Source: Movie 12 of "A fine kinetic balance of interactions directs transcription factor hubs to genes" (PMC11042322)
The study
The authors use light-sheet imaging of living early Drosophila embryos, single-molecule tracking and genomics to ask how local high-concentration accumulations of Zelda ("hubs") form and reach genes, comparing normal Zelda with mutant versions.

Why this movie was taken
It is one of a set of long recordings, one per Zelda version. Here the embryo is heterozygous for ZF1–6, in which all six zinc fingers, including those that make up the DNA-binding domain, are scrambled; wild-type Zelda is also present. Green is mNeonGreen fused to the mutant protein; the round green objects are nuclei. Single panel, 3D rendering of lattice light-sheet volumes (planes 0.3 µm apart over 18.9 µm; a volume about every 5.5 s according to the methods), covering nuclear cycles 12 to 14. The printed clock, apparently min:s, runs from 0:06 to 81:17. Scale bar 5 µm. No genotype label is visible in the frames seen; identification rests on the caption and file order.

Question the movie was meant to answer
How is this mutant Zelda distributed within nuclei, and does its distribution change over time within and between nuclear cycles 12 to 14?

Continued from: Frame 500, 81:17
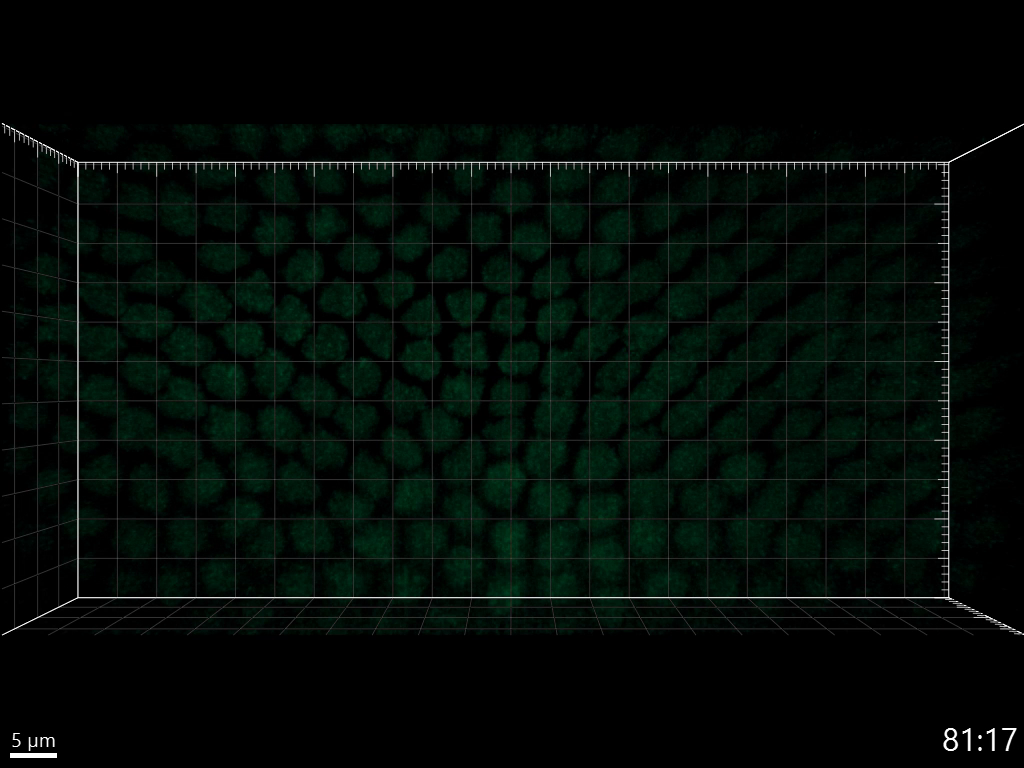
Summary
The nuclei of this syncytial embryo repeatedly import zinc-finger-scrambled Zelda, cluster a small part of it briefly, disperse it and release it at mitosis. Four rounds of loss begin near 0:25, 9:22, 21:00 and 38:40, so the intervals lengthen from about 9 to 12 to 18 minutes. Each is followed by about twice as many, smaller nuclei. Counting back from the final long interphase, these are probably the divisions out of cycles 10, 11, 12 and 13, so the recording seems to start earlier than the stated cycle 12. The protein leaves as envelopes presumably become permeable, and no chromosomes are labelled. One side of the field leads the first two divisions and the opposite side leads the last, and post-mitotic flow reverses accordingly. Import resumes near 4:00, 13:36, 25:29 and 43:42. Mottled protein resolves into foci about one to three minutes later (5:18, 14:54, 27:36, 46:28), then evens out as nuclei swell. From about 47 minutes the signal declines slowly through cycle 14, with only faint specks, through falling Zelda, bleaching, nuclear lengthening in depth, or some combination. Import and nuclear retention therefore do not need intact zinc fingers.

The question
The movie answers the question partly. Mutant Zelda is mostly diffuse within nuclei, with a minority in small foci. Its distribution does change within cycles: it is mottled on re-import, focal in early interphase (16:02, 27:36, 46:28) and nearly uniform later (20:45, 38:10, 52:00). The pattern recurs each cycle, but the foci look most prominent around 7:00 and 16:02, in probable cycles 11 and 12, and finer afterwards; fading signal may exaggerate this. Faint specks late in cycle 14 (76:54–79:50) are uncertain and may be mostly noise. In the paper's side-by-side cycle 13 movie, wild-type Zelda forms brighter foci than this mutant (roughly 40% more contrast in the best-focused nuclei), and in its long wild-type movie foci remain visible late in cycle 13. Scrambling the fingers therefore seems to weaken and shorten clustering without abolishing it, but embryos and display differ. Without a DNA marker, unlabelled wild-type Zelda made visible, or raw data, the movie cannot show whether the remaining foci are true hubs.

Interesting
1. Foci follow each nuclear re-formation and disperse before mitosis. Wild-type Zelda also loads onto condensed chromatin in telophase and then breaks into clusters (PMC6307861), and RNA polymerase II clusters form two to four minutes after mitosis and then decline, except at histone locus bodies, where they dominate later (PMC9667882). The mutant foci could be passengers in such clusters through contacts with wild-type Zelda, or protein trapped in a body or compact chromatin. I am fairly sure of the timing, unsure of the cause. Co-imaging histone, HP1, histone-locus-body markers and differently tagged wild-type Zelda, and removing wild-type Zelda, would test this.

2. Some foci stay at one nuclear site while flickering, especially around 14:54–17:01, and one edge focus holds its place from 27:36 to about 28:44. They may be anchored sites exchanging protein. I am fairly sure of persistence, less so of exchange. Tracking foci relative to tagged loci or lamin, with single-molecule residence times and photobleaching recovery, would test this.

3. One crowded nucleus released its protein late in the division out of cycle 13 (40:17), and a tailed body at its site later disappeared (by 46:18). This may be a failed division followed by elimination from the cortex. The delay is clear; continuity and sinking are only probable. Histone and membrane markers, deeper volumes and checkpoint (Chk2) mutants would test it, and wild-type comparison would show whether the mutant protein contributes.

